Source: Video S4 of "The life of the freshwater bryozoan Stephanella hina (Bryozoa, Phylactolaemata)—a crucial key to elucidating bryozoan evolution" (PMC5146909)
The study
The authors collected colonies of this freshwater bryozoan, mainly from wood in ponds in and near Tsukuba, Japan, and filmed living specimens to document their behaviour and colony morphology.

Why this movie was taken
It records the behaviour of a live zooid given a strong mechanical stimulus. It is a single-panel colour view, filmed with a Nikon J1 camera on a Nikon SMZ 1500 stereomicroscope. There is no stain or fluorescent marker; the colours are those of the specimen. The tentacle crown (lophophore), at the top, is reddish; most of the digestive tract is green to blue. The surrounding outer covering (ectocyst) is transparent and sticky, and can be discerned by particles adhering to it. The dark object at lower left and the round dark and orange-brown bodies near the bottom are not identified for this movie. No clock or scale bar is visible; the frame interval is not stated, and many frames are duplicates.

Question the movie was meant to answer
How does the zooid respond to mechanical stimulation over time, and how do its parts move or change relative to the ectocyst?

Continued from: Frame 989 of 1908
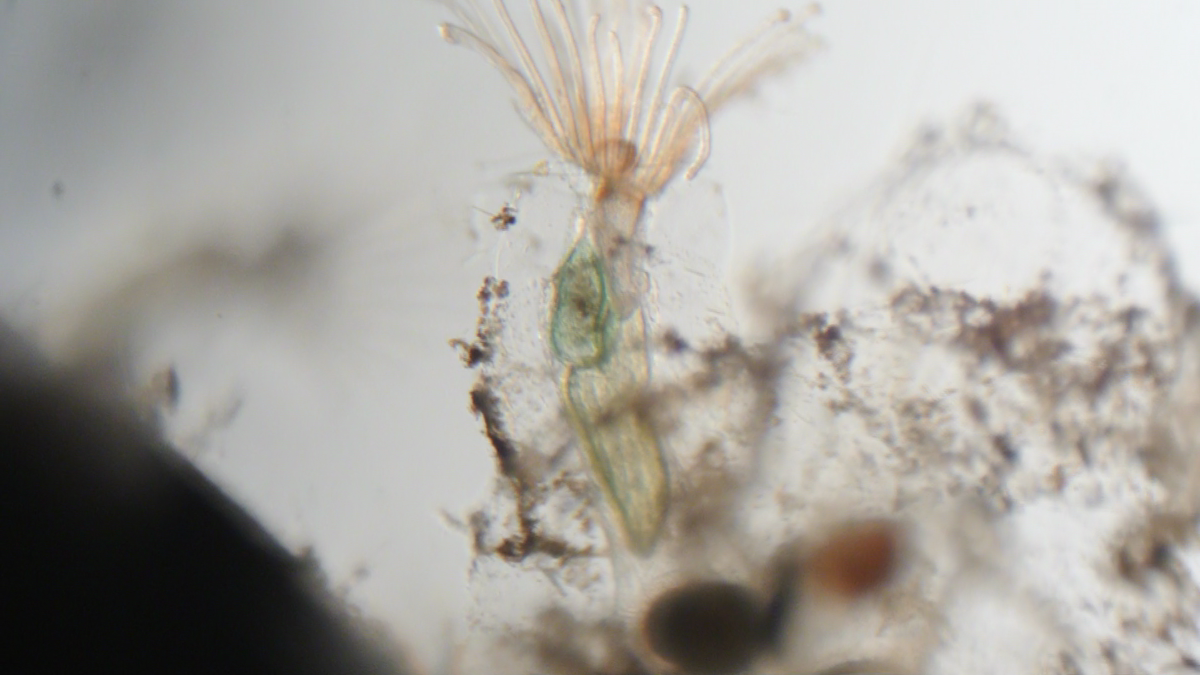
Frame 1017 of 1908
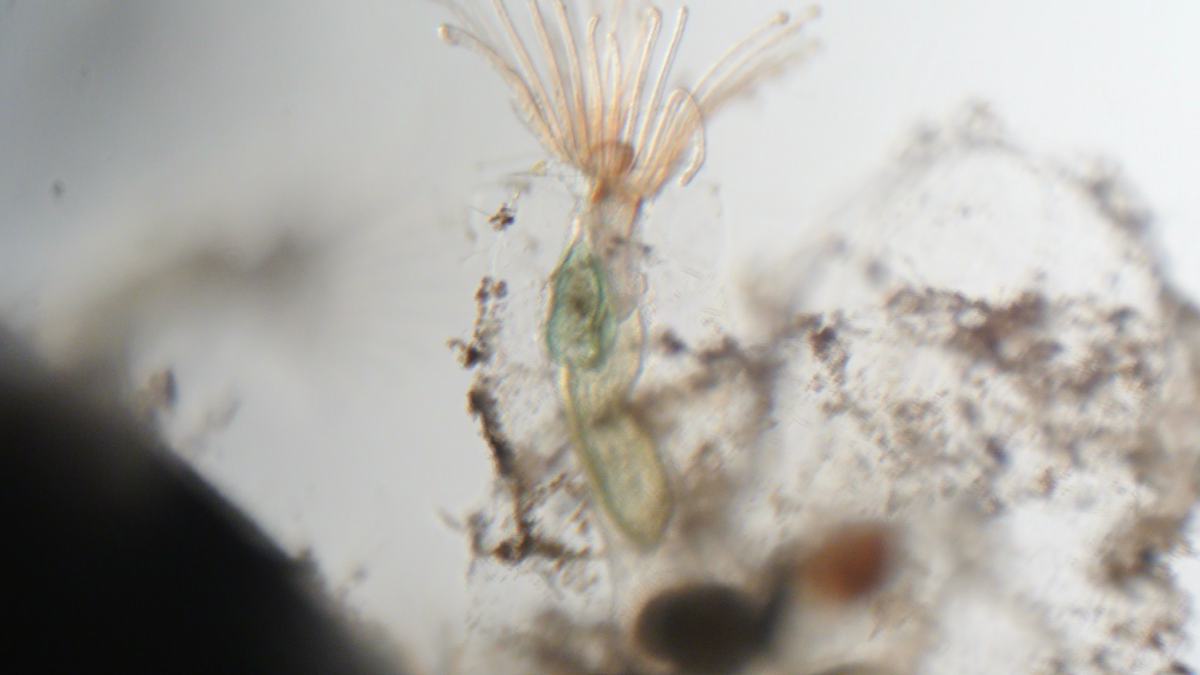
The zooid takes a further disturbance without making its escape withdrawal. A large, out-of-focus dark object, probably the probe, sweeps past beside the crown. Crown, gut and particle-laden ectocyst are all shaken and displaced, so much of this movement is passive. At the worst blur the crown dips toward the base more than the stomach's tip does, but the intestine and stomach remain visible along the trunk throughout, so the polypide never withdraws fully. Eight frames later the crown is back outside its covering with the tentacles still fanned, and the same outer one is curled at the end.

The dip could be simple pushing or a brief, partial pull by the retractors, since this species can also contract only partway when tapped. The stimulus may not have reached the threshold for full escape, or the first one may have left the animal less responsive; blur hides any direct contact. The ectocyst particles return to nearly their former arrangement, so the covering springs back.

Digestion appears to continue: the stomach's waist moves down from just below the green part, and its blind end becomes broader and rounder. This supports a renewed peristaltic wave running toward the caecum tip.

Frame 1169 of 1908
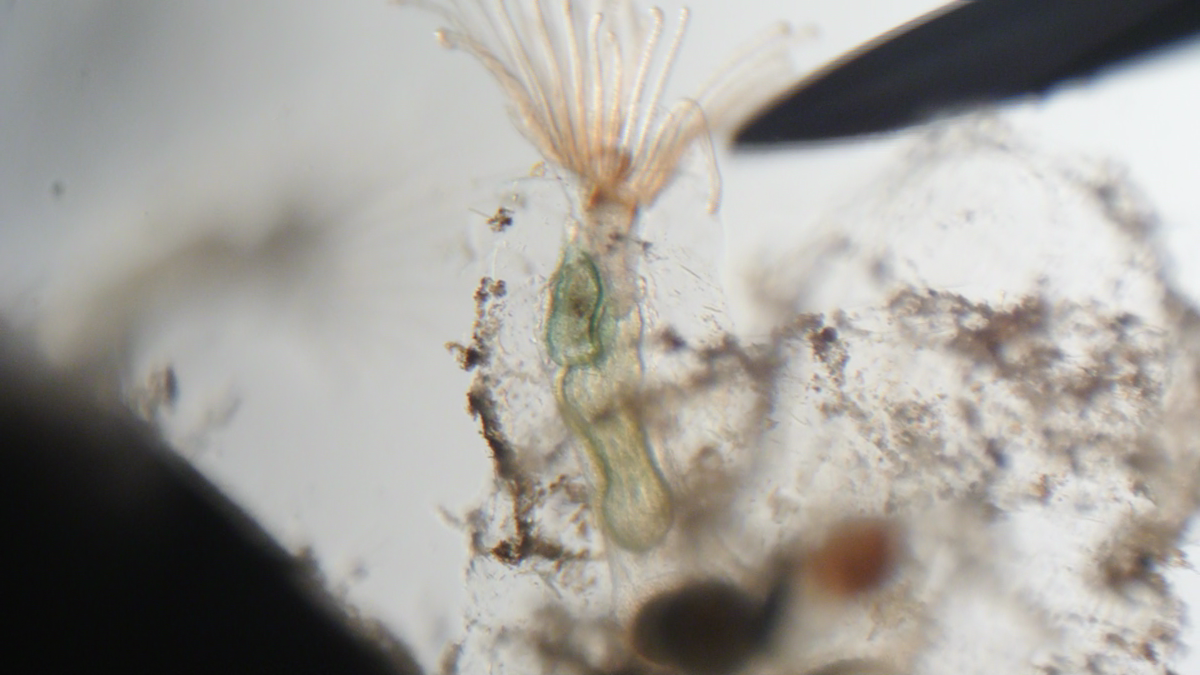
The zooid stays extended and goes on digesting while the probe returns, with no withdrawal so far. The stomach completes a contraction cycle: its waist travels toward the blind end, the caecum tip narrows as the wave arrives, then the tip swells again as a new waist forms and starts down. One cycle takes about 116 frames, and the preceding wave, before the disturbance, was the same interval earlier. The shaking therefore neither stopped nor visibly reset the rhythm, which probably keeps mixing food with digestive secretions.

The curled outer tentacle relaxes over the interval, its hook opening into a longer, drooping curve while its neighbours stay spread. This fits local muscle relaxation, although water drag could help.

Over the last twenty frames or so the probe reaches in among the outer tentacles, its tip overlying them close to the crown base, and then backs off to their edge. The tentacles stay spread; the crown base ends slightly lower while the particles on the trunk ectocyst barely move. That dip could be a weak retractor twitch or simple pushing. Touch cannot be confirmed because the probe overlaps the crown, but its nearness, even near the crown base, has not triggered escape.

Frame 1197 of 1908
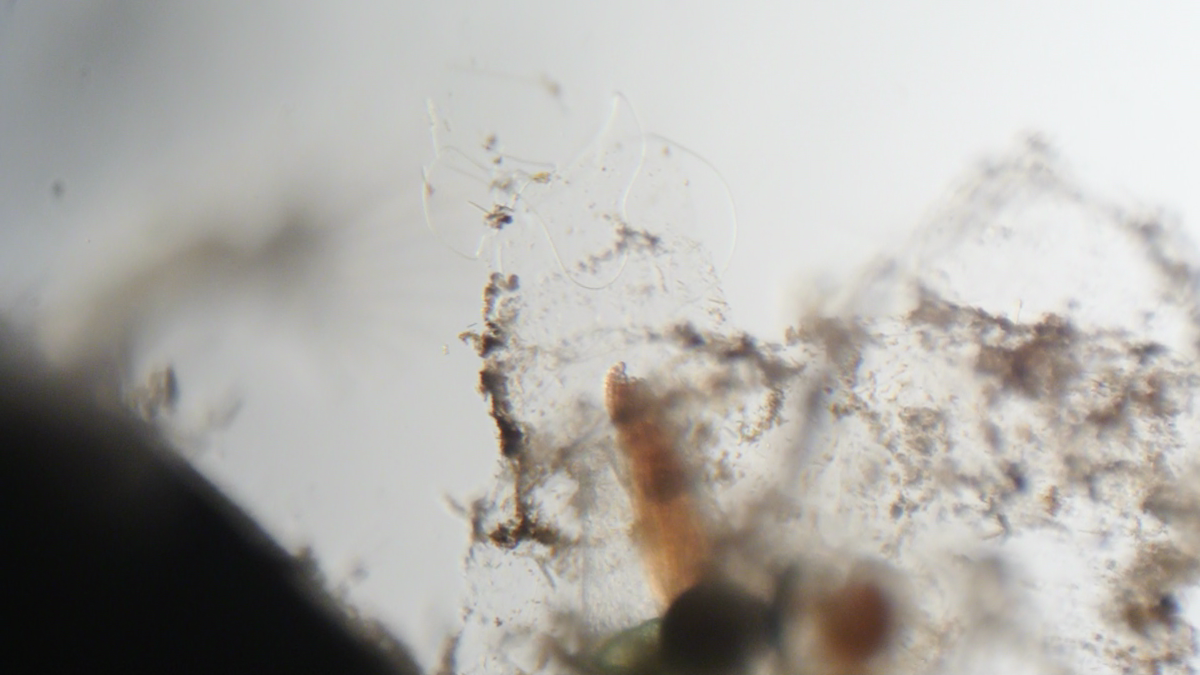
The zooid makes a second full escape withdrawal, this time when the probe tip overlies the crown base at the mouth. The tentacles are still fanned then, but within four frames crown and gut are back beside the dark body. This again fits a threshold. The tip had lain almost as close moments before without effect, so firm contact or force probably matters as well as disturbance near the mouth and ganglion. The full response also weakens my suggestion that the first stimulus had left the animal less responsive.

The tentacle tips are slightly splayed on arrival and close into a tight point within the next few frames, so final packing lags the pull, perhaps because the sheath squeezes them or water drag fades.

The probe then pushes the vacated upper ectocyst, which bends sideways with its particles and springs largely back, although its threads end up rearranged. The bundle tip shifts slightly and returns. The covering is therefore elastic, and the withdrawn polypide, probably already at its limit, retreats no further.

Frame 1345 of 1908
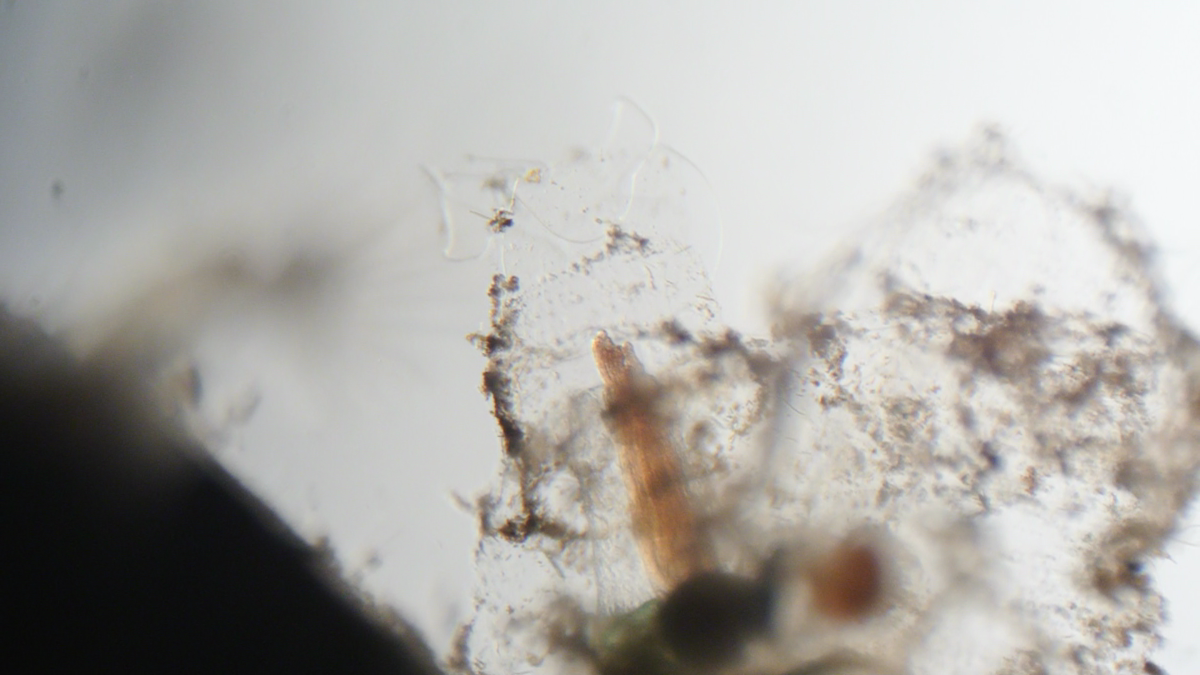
The zooid is still closed deep in its covering after its second escape, but its polypide creeps outward through nearly the whole interval. Once the prodded ectocyst has settled, about 30 frames after the pull, the tentacle tips rise steadily against the particles that cross the bundle and the row above it, gaining roughly a seventh of the bundle's length and ending about level with that row. One slim tip leads the blunter ones. The rise shows before the view starts to shrink optically near the end, and the colony's slight tilt is too small to explain it.

The first withdrawal was followed by creep just as soon, so a second escape has not obviously lengthened any hold. Retractor tone is probably easing while coelomic pressure starts to push the body out, though elastic rebound may contribute.

The tentacles are still closed, with a few blunt tips distinguishable at the end. The vacated ectocyst keeps most of its particle arrangement, while its upper threads fold and sag again without a body to prop them up, supporting passive settling.

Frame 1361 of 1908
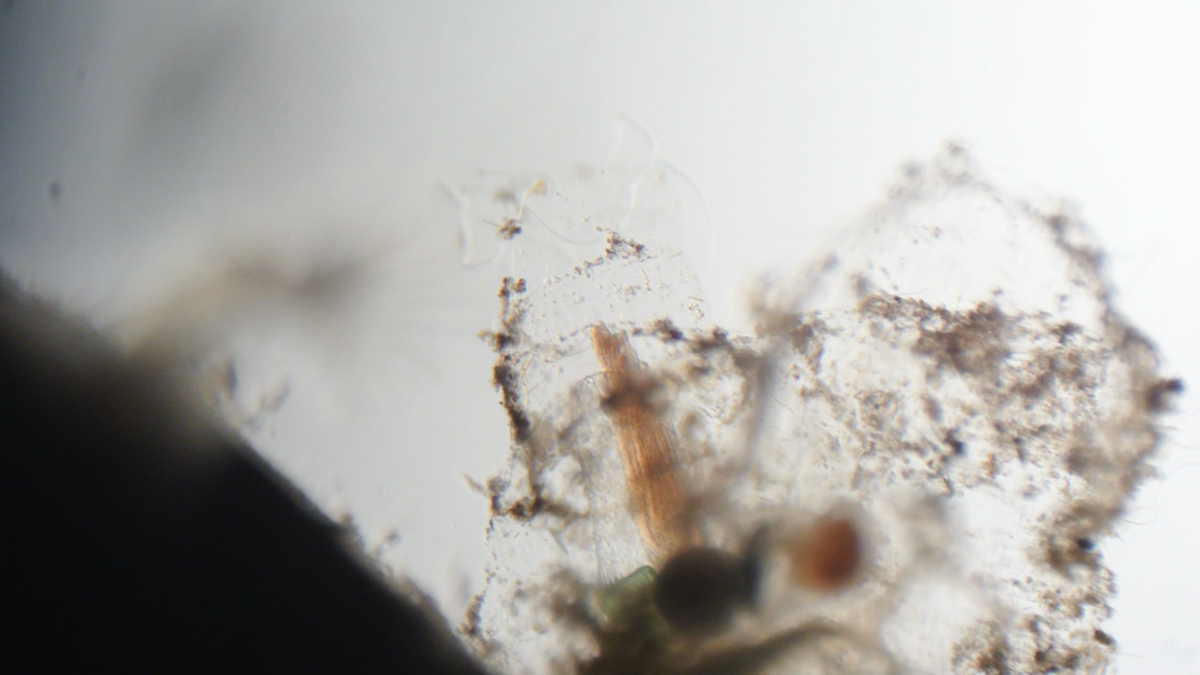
The polypide is still withdrawn and its crown closed, but it probably continues its slow creep outward. The whole view shrinks evenly toward its centre, covering and unidentified bodies included, so the apparent narrowing of the colony is optical and not a contraction. With that allowed for, the tentacle tips still gain slightly on the adjacent row of ectocyst particles, and the green gut piece rises a little beside the dark body, exposing a clearer edge. The gain is only a few percent of the bundle's length, so refocusing could account for some of it. As before, easing retractor tone with rising coelomic pressure would fit.

The tentacles remain parallel and taper to a slim tip, so spreading has not begun. A thin, transparent edge beside the bundle is now easier to make out; it may be the tentacle sheath or body wall. The ectocyst particles and upper threads keep their mutual arrangement, so the vacated covering is not visibly sagging further.

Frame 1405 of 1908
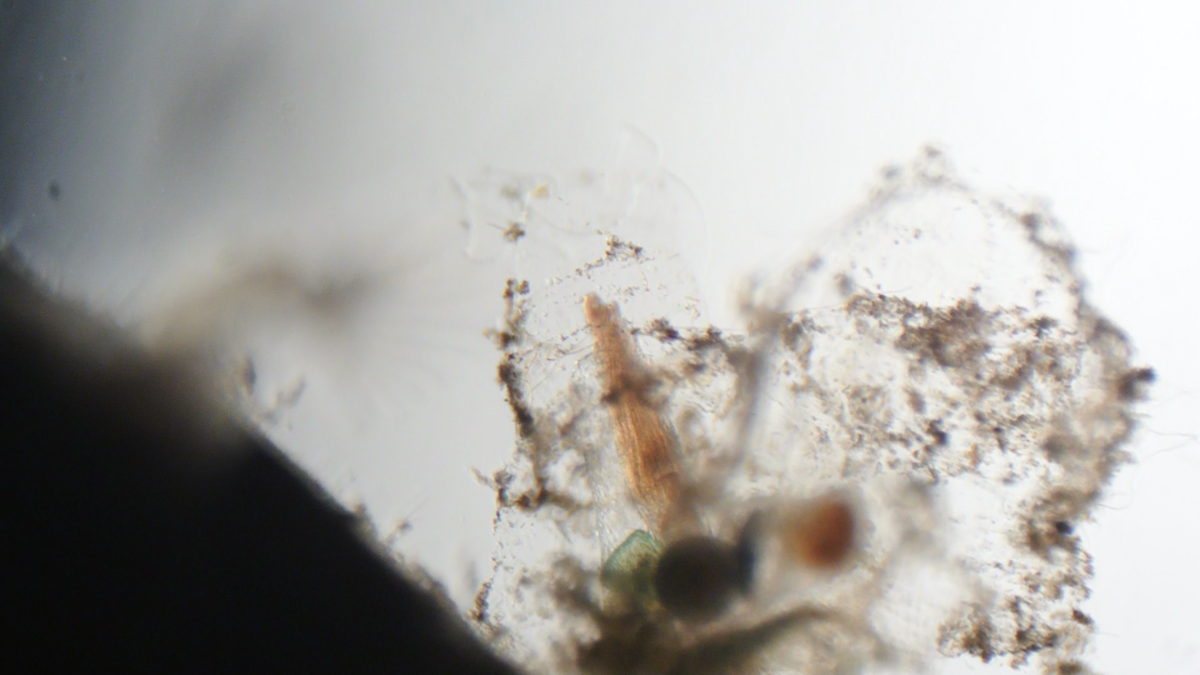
The polypide goes on sliding outward, now faster. The tips of its closed crown started about level with the neighbouring row of ectocyst particles and now stand above it by roughly 15% of the bundle's length. They also pull away from a dark particle clump that crosses the bundle and stays with the covering. The slight further shrinkage of the whole view is optical and too small to explain this.

The green gut piece rises alongside, showing a larger, rounded-to-angular end beside the dark body, so crown and gut are moving as one unit. The rise is gradual, with no jump or reversal, as expected if the retractors are letting go while coelomic pressure builds. A steady gain this large is harder to attribute to elastic rebound alone.

The tentacles stay packed in a slim point, so extension again begins before spreading. The vacated ectocyst keeps its particle arrangement.

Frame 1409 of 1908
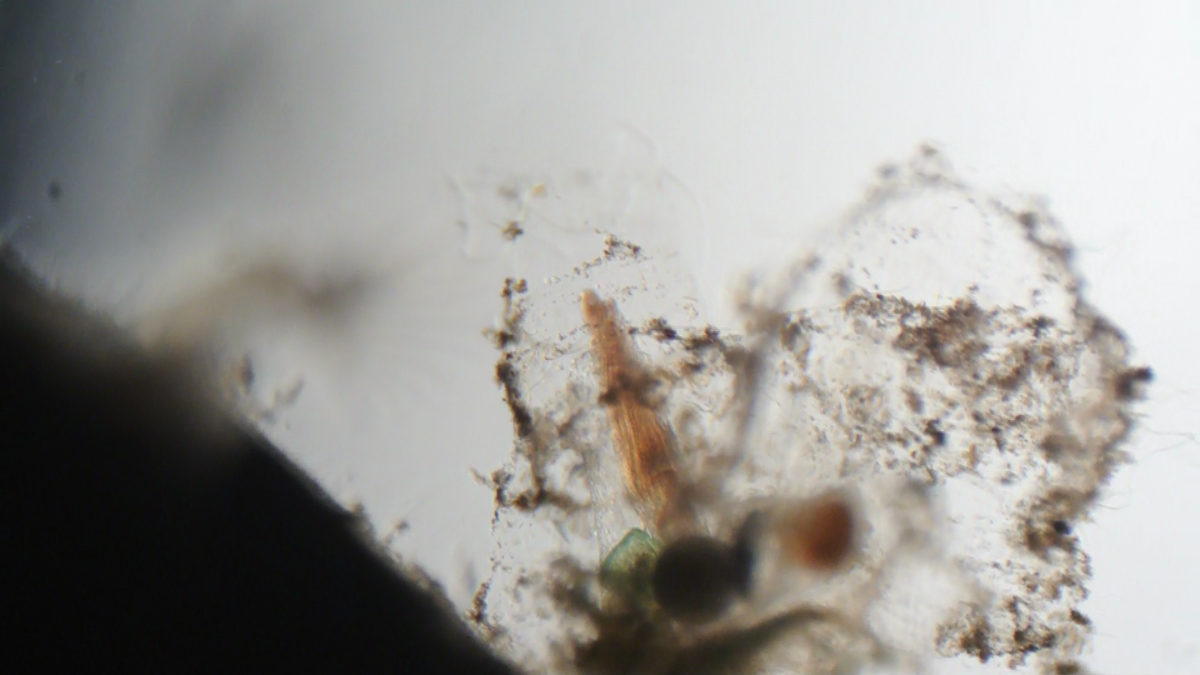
The polypide is still withdrawn with its crown closed, and at most it continues the slow outward slide over these four frames. Tentacle tips, green gut piece, ectocyst particles and even the dark object beside the colony all shift slightly the same way, so most of the displacement belongs to the whole specimen or view. Against the nearest particles the tips gain only a sliver, in the direction of the earlier rise but too little to count as separate evidence.

There is no jump, reversal or renewed retraction, which is consistent with retractor tone easing gradually while coelomic pressure pushes the body out; a brief pause would look the same. The tentacles remain packed in a slim point, and the dark particle clump still crosses the bundle at nearly the same level. The vacated ectocyst keeps its arrangement, so it is neither sagging further nor being visibly pushed by the body inside it.

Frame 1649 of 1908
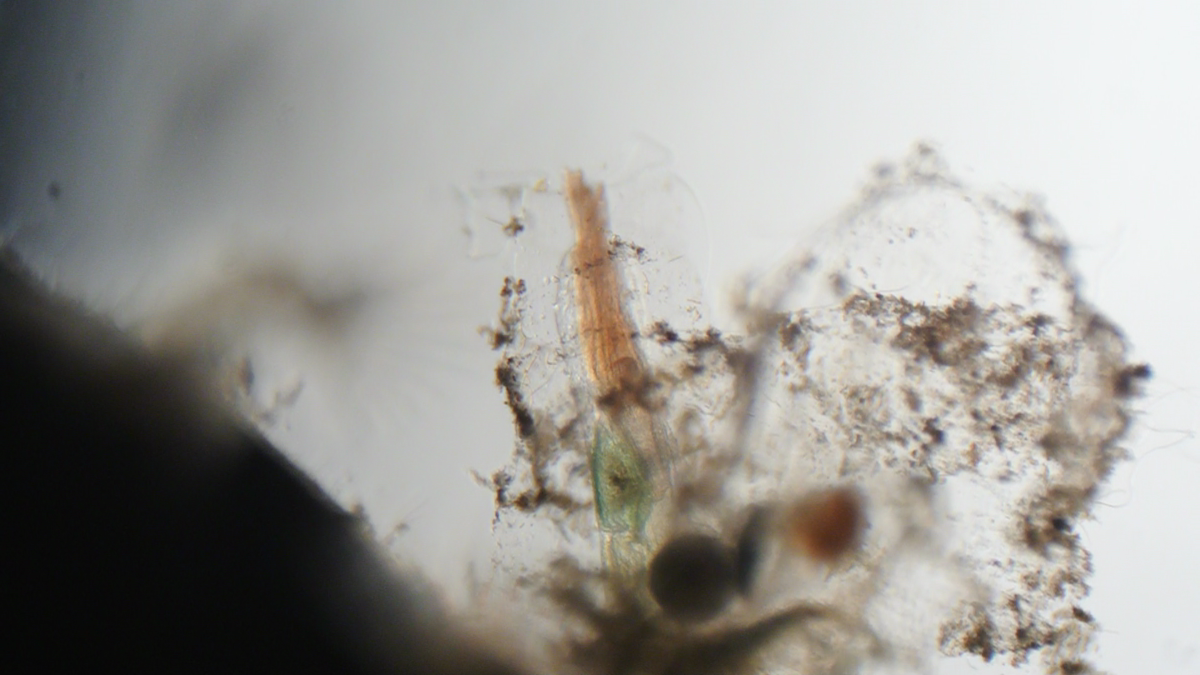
The zooid is clearly re-extending for the second time. Its closed crown slides outward by a little over half the bundle's length, quickly at first, then slowing, with a slight pick-up at the end. The dark particle clump that crossed mid-bundle stays with the covering and now lies at the crown base. The polypide reached a similar stage roughly 420–460 frames after the first escape, depending on whether tips or gut are compared, and about 470 after this one, so repeated stimulation has not greatly delayed recovery. Relaxing retractors and rising coelomic pressure still fit.

A thin, clear layer now forms rounded shoulders around the bundle, and the tips project beyond it. This is probably body wall with the everting tentacle sheath, making the tips the first part through the orifice.

The curved mouth region rises past the clump. The green gut follows, becoming a spindle with dark contents as it clears the dark body, and a sharp line separates it from emerging paler tissue, perhaps the intestine–stomach junction. The tips separate slightly, but the crown has not fanned.

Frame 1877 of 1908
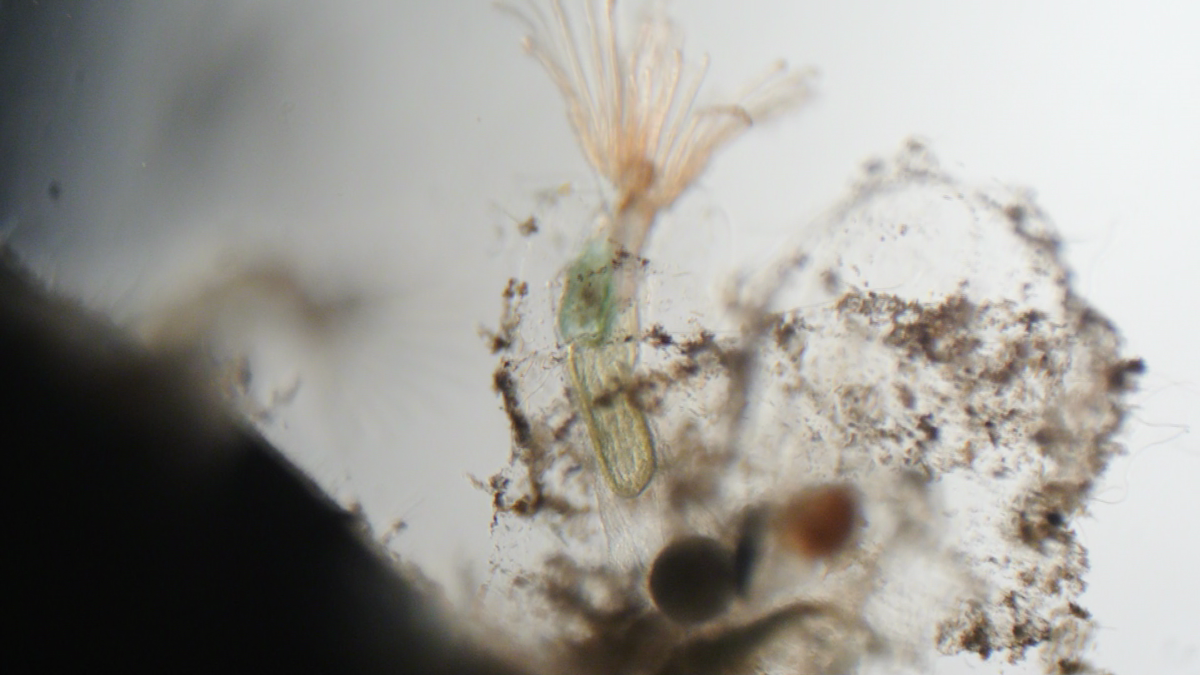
The zooid has recovered from its second escape: its crown stands outside the covering and fans open about 680 frames after the pull, no slower than the first recovery. The polypide climbs steadily, then nearly stops over the last stretch as the tentacles finish spreading, again suggesting that coelomic pressure comes into balance with residual retractor tension. The tips had begun to splay during the climb, so opening overlaps with extension as before. One outer tentacle ends curled, but beating and feeding cannot be resolved.

The rising gut clarifies its layout. The pale tube from the mouth joins a shoulder of the stomach, while the green part meets the stomach at a sharp line beside it, supporting the oesophagus and intestine readings. The green spindle broadens late, through rotation or released stretch. Fine strands trail from the stomach's blind end toward the base, probably retractor fibres or the funiculus, a cord tethering the gut. No peristaltic wave is clear. Ectocyst particles barely move, so the body again slid through it.

